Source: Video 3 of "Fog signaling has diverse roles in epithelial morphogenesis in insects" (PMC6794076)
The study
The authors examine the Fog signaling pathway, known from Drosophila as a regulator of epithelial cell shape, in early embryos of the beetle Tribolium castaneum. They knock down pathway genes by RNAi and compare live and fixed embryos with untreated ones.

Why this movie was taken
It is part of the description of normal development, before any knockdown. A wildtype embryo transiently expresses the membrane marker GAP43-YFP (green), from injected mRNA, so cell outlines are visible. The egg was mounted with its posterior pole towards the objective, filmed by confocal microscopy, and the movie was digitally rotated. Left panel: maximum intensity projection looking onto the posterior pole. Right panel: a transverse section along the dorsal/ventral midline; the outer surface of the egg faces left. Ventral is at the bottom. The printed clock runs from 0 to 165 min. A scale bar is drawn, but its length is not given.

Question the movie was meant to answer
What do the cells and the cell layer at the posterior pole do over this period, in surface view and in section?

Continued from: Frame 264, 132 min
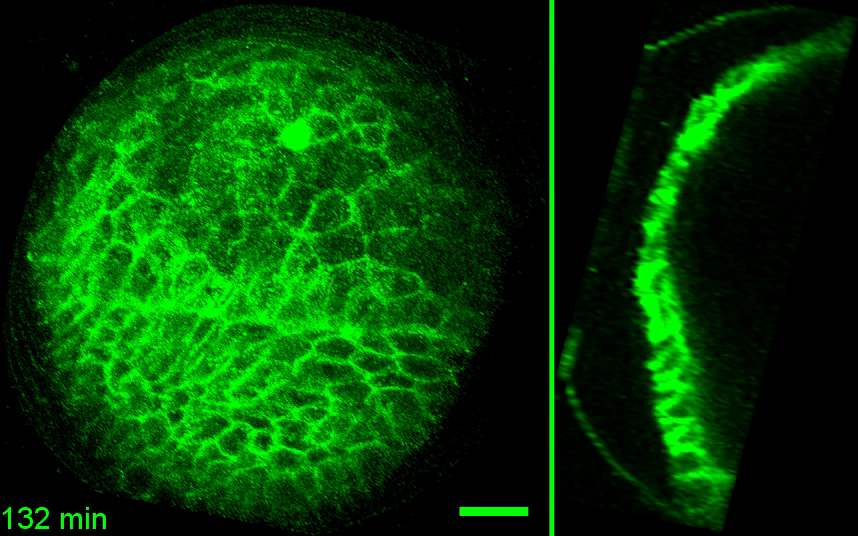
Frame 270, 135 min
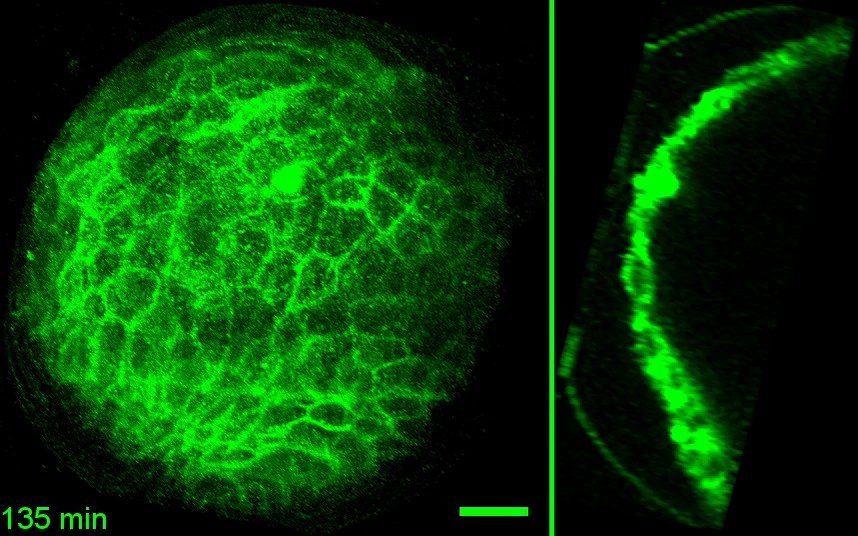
The large-cell epithelium now spreads over most of the posterior pole, while the smaller cells are carried toward the ventral margin. In surface view, the bright body moves ventrally by about two-thirds of the scale bar, and large cells nearer the border by about a full bar. Much of that difference comes from the curve of the egg: allowing for the slope seen in section, the visible sheet moves about one bar almost everywhere. It therefore travels mainly as a whole here, with little stretching along the flow.

In section, the thin layer now makes up the most posterior tissue, and the thicker layer begins farther ventrally, slanting inward. One thin-layer cell appears as a loop of separate outer and inner membranes, suggesting it is closed toward the yolk. The bright body protrudes from the yolk side of this layer, supporting attachment to or beneath it.

The continuous line at 132 min gives way to several crosswise outlines. Stacked or tilted membranes would do this as the border curves away; an actomyosin cable, known at the serosal border in Tribolium (PMC7645651), is neither shown nor excluded. Even movement over the pole fits rotation of the embryo, pull from ahead or pushing equally well.

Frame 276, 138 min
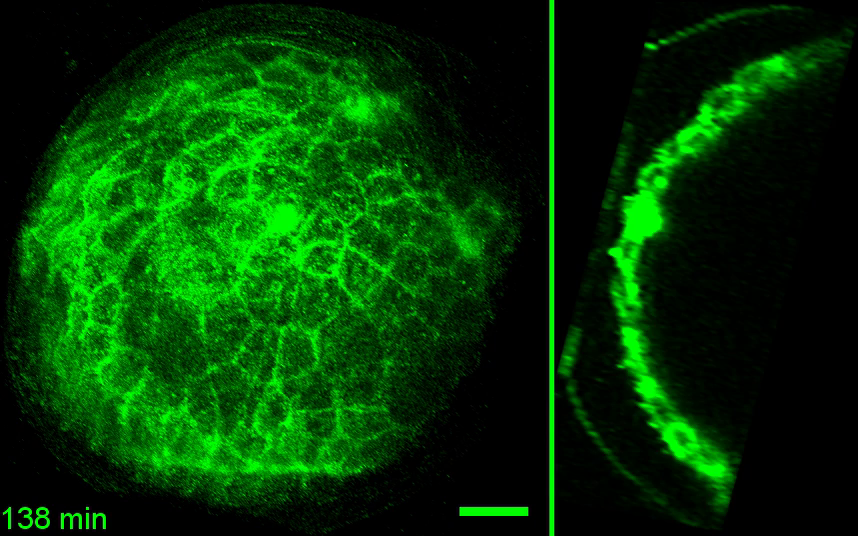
The large-cell epithelium now covers nearly the whole posterior pole, as the flow carries most of the smaller, packed cells out of view ventrally. In surface view, the bright body moves ventrally by a bit over half the scale bar, but epithelial cells level with it move almost a full bar. The body therefore lags its neighbours, probably because it sits on the yolk side and is only loosely coupled to the sheet, so it is a poor measure of sheet speed. Cells farther ventrally move a little more than a bar; after allowing for curvature, this leaves room for only slight stretching along the flow and does not separate pull from ahead from rotation.

In section, the thick, inward-slanting ventral layer gives way to a thinner, curved layer that bulges slightly closer to the posterior envelope. Small closed membrane loops appear dorsally and ventrally, supporting cells separated from the yolk, though bright bodies could look similar.

A bright, straight line forms along the ventral edge of the surface view. It could be a tensile border or cable, but the sheet curves out of view there, so steep, stacked membranes could also make it. No serosal opening or closure is directly visible.

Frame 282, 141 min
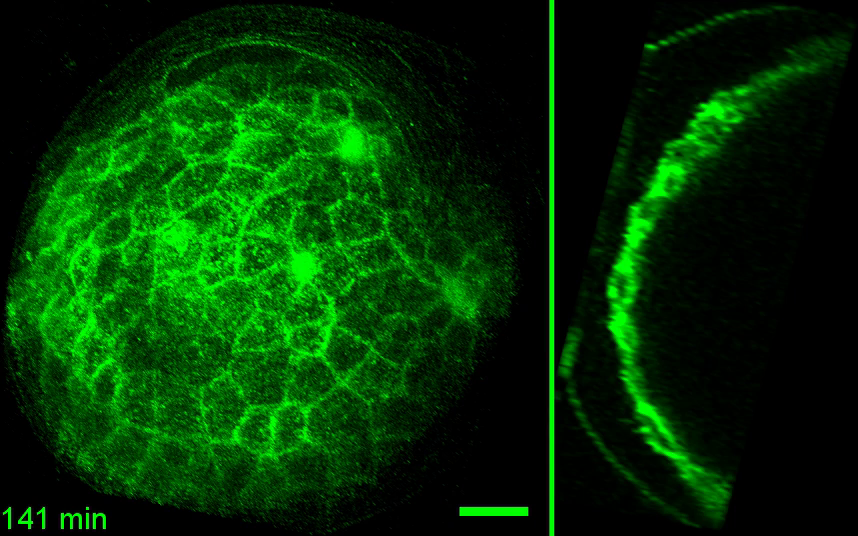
The large-cell epithelium makes another fast ventral sweep and now forms a smooth, thin cap over the posterior pole. In surface view, the central bright body moves ventrally by about 0.7 of the scale bar, lagging most epithelial cells level with it, which move a full bar or slightly more. Allowing for curvature, dorsal cells move somewhat under one bar and ventral cells about 1.2, so the sheet is now probably stretching modestly along the flow. The body's loss from the section probably reflects sideways movement out of that plane.

In section, the ventral layer thins and partly resolves into two closely spaced lines, probably outer and inner membranes of flattened cells. Crowded dorsal outlines open into clearer polygons as they come over the pole. A dark crescent opens beneath the dorsal envelope while a thinner, dimmer layer follows there, fitting tissue drawn ventrally and inward.

The straight ventral line at 138 min disappears as the sheet curves away. Stacked membranes could explain so brief a line, and a border moving out of view could too. No serosal opening is visible.

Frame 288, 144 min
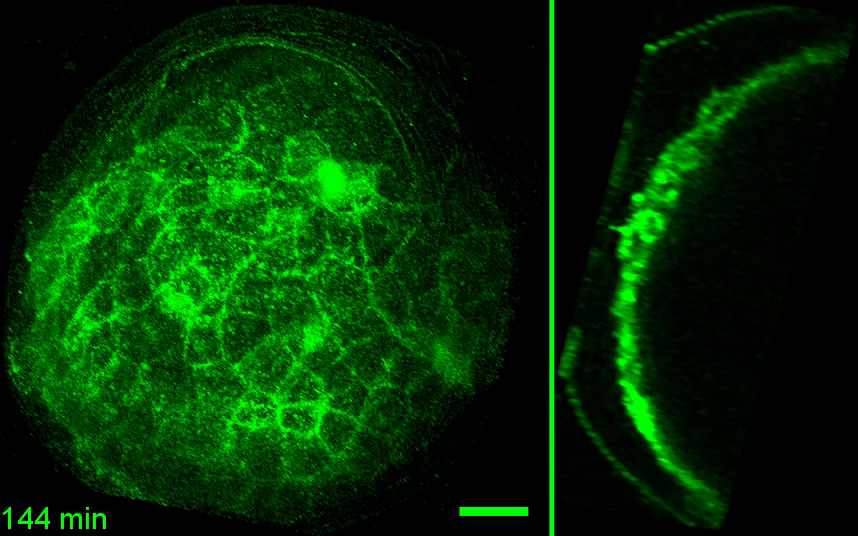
The large-cell epithelium keeps sweeping ventrally as a coherent sheet, and the tissue following it over the pole is dimmer and less regular. In surface view, two bright bodies near the centre both move about one scale bar, and ventral cells about 1.2 bars. A more dorsal body moves only about half a bar, but most epithelial cells level with it on its flank move a full bar, so this body too lags the sheet. Once curvature is allowed for, dorsal cells move about one bar, which still leaves modest stretching along the flow, and a few cells that could be followed become larger.

Many clear polygons give way to speckled, broken outlines crossed by long membranes. Thin, flattened cells could look like this when outer, inner and yolk-side membranes overlap in projection; rapid movement during the scan could add blur.

In section, the dorsal layer thins to a smooth band, while several small membrane loops cluster nearer the pole, one beside a short outward spike. These may be rounded or buckled cells, or vesicles, carried with the flow. The dark dorsal crescent widens, fitting continued ventral withdrawal, but no serosal opening is visible.

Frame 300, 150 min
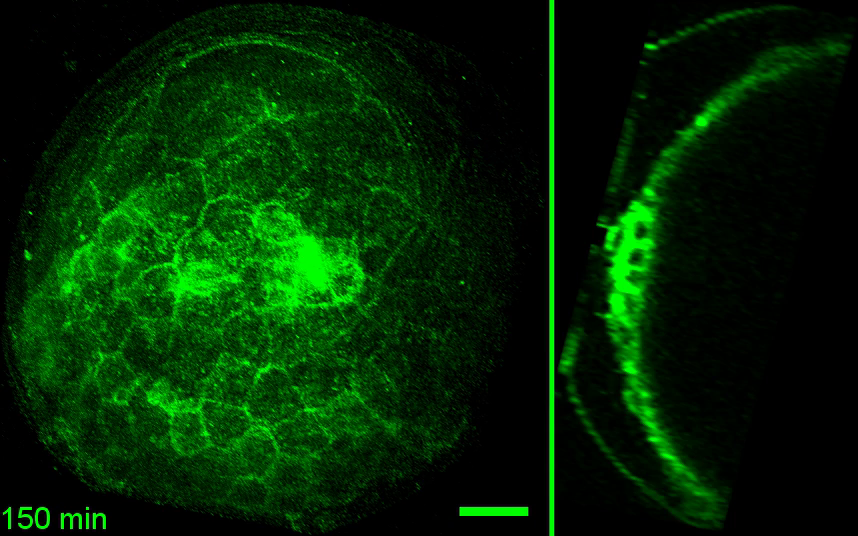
The large-cell epithelium is now slowing, and very broad, faint cells follow it over the pole from the dorsal side. In surface view, most of the sheet moves about 0.8 of a scale bar by 147 min and roughly half a bar in the next 3 min, well below the 1.2 bars its leading cells reached just before. The brightest body slows too, from about 0.7 to 0.5 of a bar. In the later step, ventral cells still move more than dorsal ones, so the leading sheet may stretch a little while the flow brakes. Clear polygons reappear at 147 min, so the broken outlines at 144 min were probably overlap or motion blur, not loss of epithelial order.

In section, the dorsal layer becomes a thin, smooth band, fitting flattened, prospective serosa-like cells. The loops near the pole gather into a thicker, ladder-like patch of compartments, with short spikes toward the envelope. This patch moves ventrally with the tissue, so it is probably a local group of rounded or crowded cells; other cells entering the section could contribute. The spikes could be protrusions or tethers to the envelope. Neither force nor fate is marked, and no serosal opening is visible.

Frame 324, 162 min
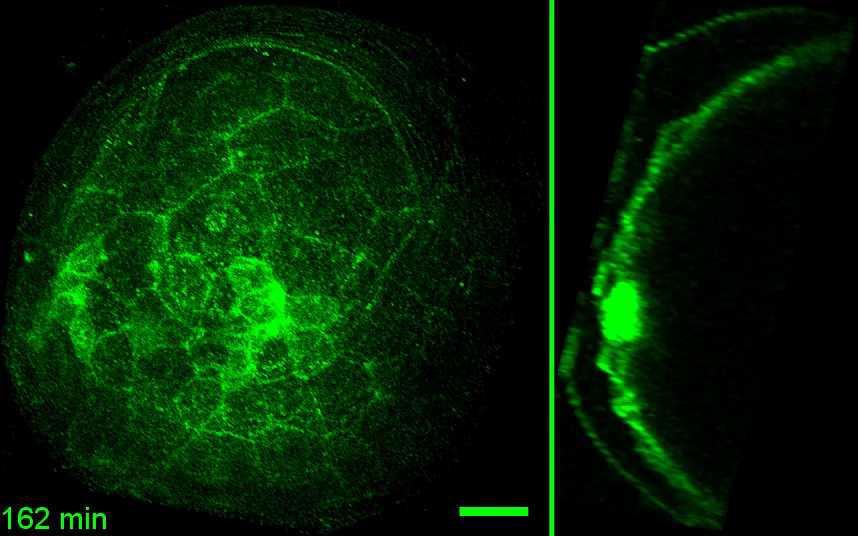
The ventral flow slows and then nearly stalls, leaving a thin sheet of very broad cells over the pole. In surface view, the brightest body advances only about a third of the scale bar per 3 min step until 156 min, then hardly moves ventrally. The crowded strip on one flank stalls too, so this is not just one lagging body. Large dorsal polygons still creep ventrally and their outlines sharpen. Their breadth and the thin dorsal band in section fit prospective serosa, but fate is unmarked.

Loss of pull, rising resistance in the stretched sheet or contact with the nearby envelope could slow the flow; none is measured. In section, the ladder-like patch gives way to a compact bright mass, probably because the bright body moves sideways into the plane rather than because the cells fuse. A small outward bulge in the dorsal layer creeps toward the pole, perhaps a thicker cell body or local buckle. Rounded cells remain crowded around the bright body, and no serosal opening or its closure is visible.

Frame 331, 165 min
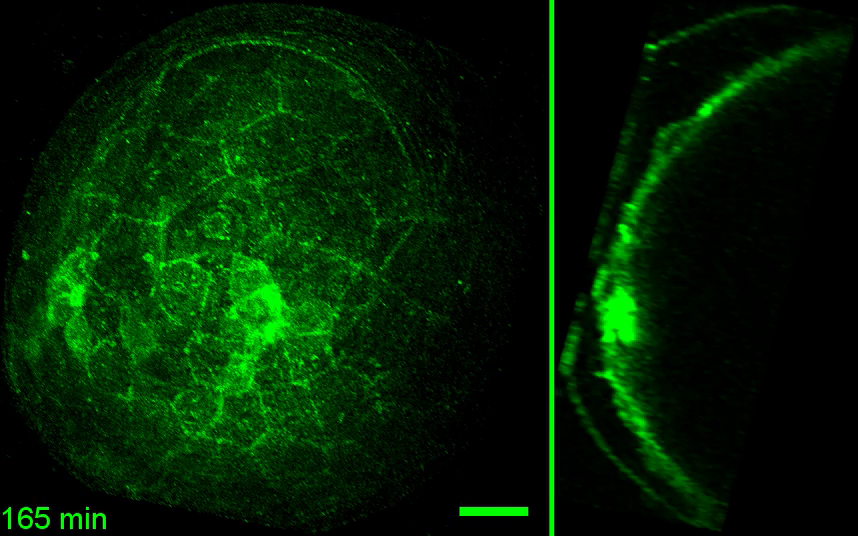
The broad-celled sheet has now almost stopped flowing. In surface view, the large dorsal polygons and the bright body shift by only about a tenth of the scale bar, so the dorsal creep seen up to 162 min has nearly ended too. Probably the pull from ahead has dropped or is balanced by resistance in the stretched sheet; neither is measured.

Local remodelling continues around the bright body. One rounded cell beside it gains a sharper outline, while several ventral outlines break into short, bright pieces. Membrane ruffling, cell rounding or overlap of thin layers could each explain this. In section, the bright mass becomes smaller and ragged, which suits clustered membranes better than one solid body, though slight sideways movement could change the slice.

The dorsal layer stays thin and continuous, fitting a serosa-like cover, but fate is unmarked. The invaginated plate remains hidden, so the movie ends without directly showing its final shape or serosal closure.

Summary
The posterior blastoderm is one continuous epithelium that changes cell shape, folds inward and flows ventrally throughout. At 0 min its cells are similar polygons in an even layer. Dorsal tissue creeps ventrally from the start while the ventral margin stays put, so the sheet converges. From about 24 min, central and ventral apices shrink and the cells lengthen, while followed dorsal cells keep their size. The ventral plate recedes from the envelope from 39 min, becomes a broad depression by 72 min and sinks out of the imaged volume by 99 min, with a dorsal lip above it.

The flow quickens gradually to about 0.3 scale bar per 3 min at 72–108 min, then accelerates about fourfold from 111 min, peaking near 1.2 bars at 129–132 min. The lip is carried across the depression, small, packed cells leave view ventrally, and larger cells follow from 126 min, covering nearly the whole pole by 138 min. Flow falls from 144 min and has almost stopped by 165 min, leaving a thin, broad-celled sheet. This fits posterior amniotic fold formation and serosal spreading over the posterior pole known in Tribolium (PMC7645651), where the first posterior retraction partly reverses as the serosa arrives (PMC13569860). Contractility, pull and push remain unmeasured, and cell fates are unmarked.

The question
The movie answers the question partly. Cell and sheet behaviour are clear: a uniform layer (0 min) converges and becomes regionally columnar (24–39 min), bends inward (54–84 min), forms a dorsal lip and flows ventrally over the plate (99–150 min). It ends as a thin cover of very broad cells (165 min). The section at 84 min best shows invagination; 123 and 138 min show the advancing fold and its replacement by thinner tissue.

Individual apices shrink in the plate, by nearly a third at its centre between 39 and 54 min. In the study's companion subapical movie of the posterior pole, apices also shrink, and its caption describes pulsatile constriction and intercalation; active constriction is therefore likely, but the force is not shown here. The plate leaves the imaged volume, so its final shape, an enclosed amniotic cavity and serosal closure are not shown.

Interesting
1. A slow ventral flow that accompanies invagination later accelerates about fourfold. A second force may take over, such as pull from ahead, pushing by the spreading serosa or rotation of the embryo with its yolk. I am confident of the change in speed. I have low confidence in any one force: after allowing for curvature the sheet moves almost evenly until about 135 min, with only modest stretching at 138–144 min. Anteroventral attachment to the envelope is thought to help make Tribolium's flow unidirectional (PMC13569860). Cell tracking in whole-embryo light-sheet movies and laser cuts ahead of or behind the lip would test this.

2. Cells on one flank are ovals lying across the flow at 123 min and stay about twice as wide as long as they are carried over the pole. They lie just ahead of the larger cells, so a lasting tissue stress at that border could shape them. My confidence is moderate because tilt adds to the effect early on. Three-dimensional segmentation with a myosin reporter would help.

3. Bright bodies arrive from the dorsal side with the thin sheet, lag most cells level with them from 135 min and cluster near the pole by 165 min. They probably sit on the yolk side and could be dying or extruded cells. Germ cells seem less likely because the bodies appear with tissue coming from dorsal, long after the plate has sunk. My confidence in any identity is low. Caspase and vasa labelling would distinguish these.

